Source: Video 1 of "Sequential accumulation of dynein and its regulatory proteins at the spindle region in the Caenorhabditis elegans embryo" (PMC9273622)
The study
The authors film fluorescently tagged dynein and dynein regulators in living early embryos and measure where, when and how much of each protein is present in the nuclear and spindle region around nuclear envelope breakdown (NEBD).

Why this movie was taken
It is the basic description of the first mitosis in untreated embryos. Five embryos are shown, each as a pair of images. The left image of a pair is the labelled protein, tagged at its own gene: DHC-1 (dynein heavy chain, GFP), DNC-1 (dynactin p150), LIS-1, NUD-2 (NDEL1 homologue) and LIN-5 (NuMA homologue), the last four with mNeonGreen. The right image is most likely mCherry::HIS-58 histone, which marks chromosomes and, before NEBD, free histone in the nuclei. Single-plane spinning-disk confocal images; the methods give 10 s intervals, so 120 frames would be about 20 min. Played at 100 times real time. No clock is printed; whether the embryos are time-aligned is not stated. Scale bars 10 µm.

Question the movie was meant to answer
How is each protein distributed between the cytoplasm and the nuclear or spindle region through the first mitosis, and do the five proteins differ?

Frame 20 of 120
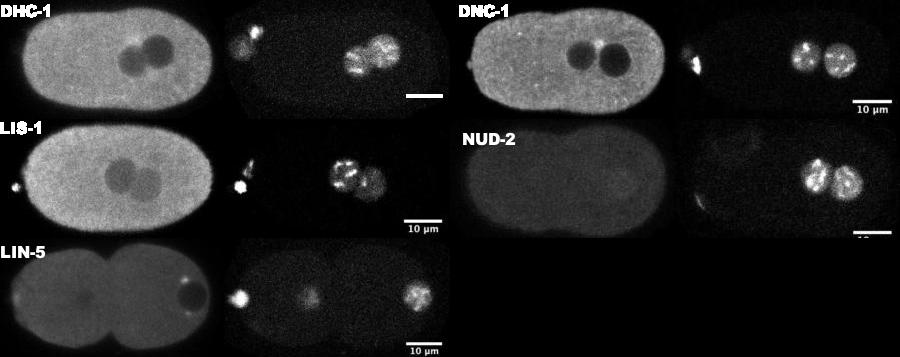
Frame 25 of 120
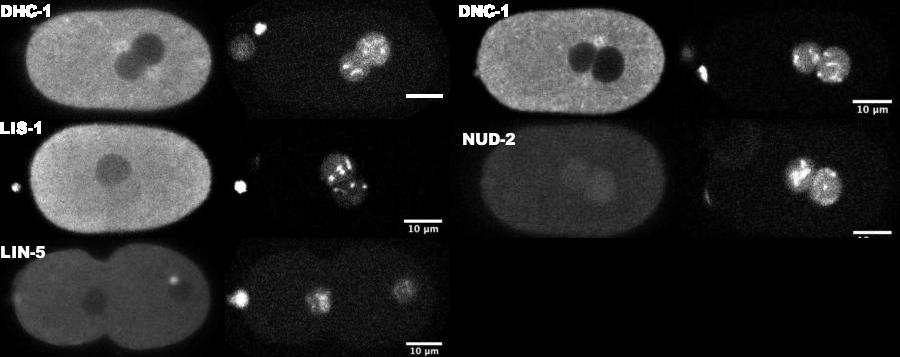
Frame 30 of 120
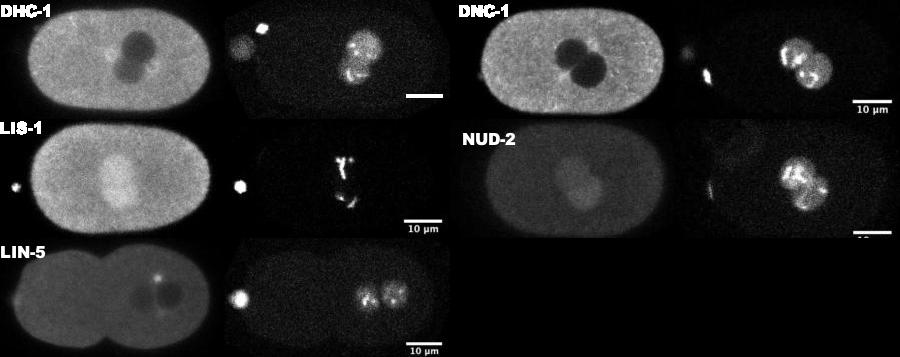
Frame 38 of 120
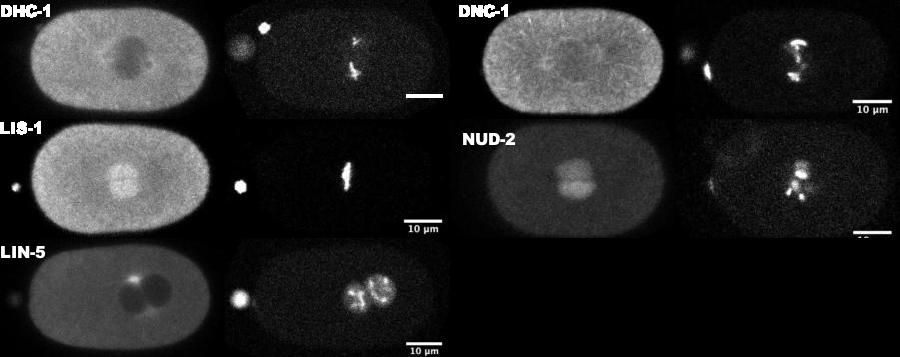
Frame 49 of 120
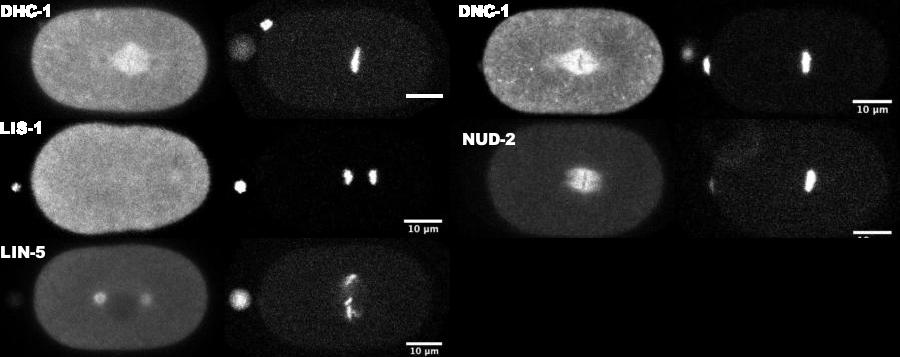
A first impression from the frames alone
NUD-2 and its partner LIS-1 concentrate very differently in the same compartment. Seen: NUD-2 is already enriched before NEBD and climbs to about five times the cytoplasm on the displayed scale, while LIS-1 stays excluded until free histone leaves and ends at only about 1.3 times. Known: the two proteins bind each other, and the background study's inert dextran also reaches about 1.3. Inference: either most nuclear NUD-2 is not in a LIS-1 complex, or cytoplasmic LIS-1 is so abundant that recruiting an equal number of molecules barely changes its ratio. These have opposite meanings and a ratio cannot tell them apart.

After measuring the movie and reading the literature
Scarce NUD-2 and abundant LIS-1 concentrate differently
In the dividing worm egg the dynein helper NUD-2 becomes about five times more concentrated around the chromosomes while its partner LIS-1 rises only about 1.3-fold, but the paper's own brightness table shows gains of the same order for both, because LIS-1 starts out about six times brighter.

Not testable here, and so stated first: how much NUD-2 carries LIS-1. What follows concerns amounts, not binding.

The contrast is real, in one embryo per protein. NUD-2 passes the cytoplasm about two minutes before free histone leaves, reaches 1.6-fold at frame 31 and about 2-fold as histone starts to fall, then climbs to 5.0-fold at frames 47-48. LIS-1 stays at 0.60-0.64 until frame 25, jumps as free histone disappears, peaks at 1.36 at frame 31 and holds near 1.3 until anaphase. No measured pixel is clipped, and published averages from 8 and 11 embryos are 4.6 and 1.5. Under nocodazole the order repeats, one embryo each, although LIS-1 reaches 2.3 locally on chromosomes.

The paper reports this: NUD-2's early, strongest accumulation is in its abstract, and both proteins are plotted in Figs 2b and 4a.

The first reader argued that a ratio cannot separate "most NUD-2 is not with LIS-1" from "LIS-1 is so abundant that equal recruitment barely shows". That is correct, but the paper also prints raw intensities, both with mNeonGreen: embryo level 140 (NUD-2) and 900 (LIS-1), peak 630 and 1310. Gains over the embryo level are about 490 and 410, ratio 1.22 with a 95% range of 0.97-1.53. Over the nuclear level at breakdown they are 427 and 635, the opposite order. So the gains are of the same order, not shown equal, and LIS-1 still outshines NUD-2 twofold in the spindle region.

Similar gain is not shared recruitment. LIS-1's initial step is the same in nud-2(RNAi), though it is later lost (Fig 5c). From those curves, read by eye, 40-50% of the LIS-1 gain does not need NUD-2, and the dependent part is about 0.3-0.4 LIS-1 per NUD-2. NUD-2 localises without LIS-1, through HCP-1/2 (PMC5818066).

Before breakdown the other horn fits better. One-to-one import would raise nuclear LIS-1 by about 0.14, yet its mean trace is flat with or without NUD-2. Against this, the movie embryo rises slightly (0.61 to 0.64), and PMC5818066 recalls an earlier report of LIS-1 entering before breakdown.

My mass-balance checks did not close for either protein. Other limits: separate strains, arbitrary units, RNAi of unknown depth, and Figs 1, 3, 6 and 7 not viewed. The result is well supported but largely already published, so interest is low.

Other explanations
A. Display scaling, clipping or background creates the five-fold value: under 3%. Movie 5.0 vs published background-subtracted 4.6; no clipping.
B. One shared LIS-1/NUD-2 complex brings in equal numbers: about 10%. For: gains over EI are similar. Against: different onset, LIS-1 step unaffected by nud-2(RNAi), NUD-2 localises without LIS-1, and gains over the NEBD level differ (427 vs 635).
C. Most spindle NUD-2 lacks LIS-1 because LIS-1 is short: about 10%. LIS-1 is about 2:1 over NUD-2 there. Occupancy is unmeasured, so NUD-2 could be unbound for other reasons (competition, phosphorylation).
D. LIS-1's 1.3 is only the general accumulation that dextran also shows: about 50% for the first, NUD-2-independent part (inference). Against for all of it: LIS-1 later drops in nud-2(RNAi), the paper finds LIS-1 above free mNG, and LIS-1 reaches 2.3 on chromosomes in nocodazole.
E. Unequal mNeonGreen maturation or out-of-focus light distorts the comparison: possible at tens of percent; haze overstates pre-NEBD nuclear LIS-1. A shared autofluorescence offset leaves each excess unchanged.

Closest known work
Nearest: PMC9273622 (source, opened): same proteins, curves, intensities and nud-2(RNAi). What is left as new is only a subtraction of printed numbers and the explicit occupancy question.
PMC5818066 (opened, passages): NUD-2::mCherry becomes enriched in pronuclei just before NEBD; needs HCP-1/2; persists after LIS-1 depletion; LIS-1::GFP at kinetochores falls to 65% in nud-2 null while total LIS-1 is unchanged. Differs: transgene, kinetochore rather than whole spindle region, no LIS-1:NUD-2 ratio in the passages read. It says NUD-2's nuclear enrichment resembles an earlier description of LIS-1, which conflicts with the exclusion of endogenous LIS-1 here; I did not open that older paper.
PMC10248797, PMC10632352, PMC10511499, PMC9041303 (not opened, search abstracts only): NDE1/NDEL1-LIS1 binding and dynein activation; no embryo partition measurement in the abstracts.
No FCS calibration of LIS-1 and NUD-2 in zygotes turned up in the searches.

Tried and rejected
Display, clipping, repeated-frame and background artefacts rejected. A first histone-offset script failed on the NUD-2 panel; the 227-px offset from the LIS-1 panel was used and checked by eye. The spherical mass balance failed as a quantitative test for both proteins. Exact equality of the gains was dropped: it depends on the baseline (490 vs 410 over EI, 427 vs 635 over the NEBD level). Small-window maxima in Videos 2 and 3 are biased upward (baseline about 1.2) and are not compared with whole-region means. Molecule numbers cannot be calibrated from any movie.

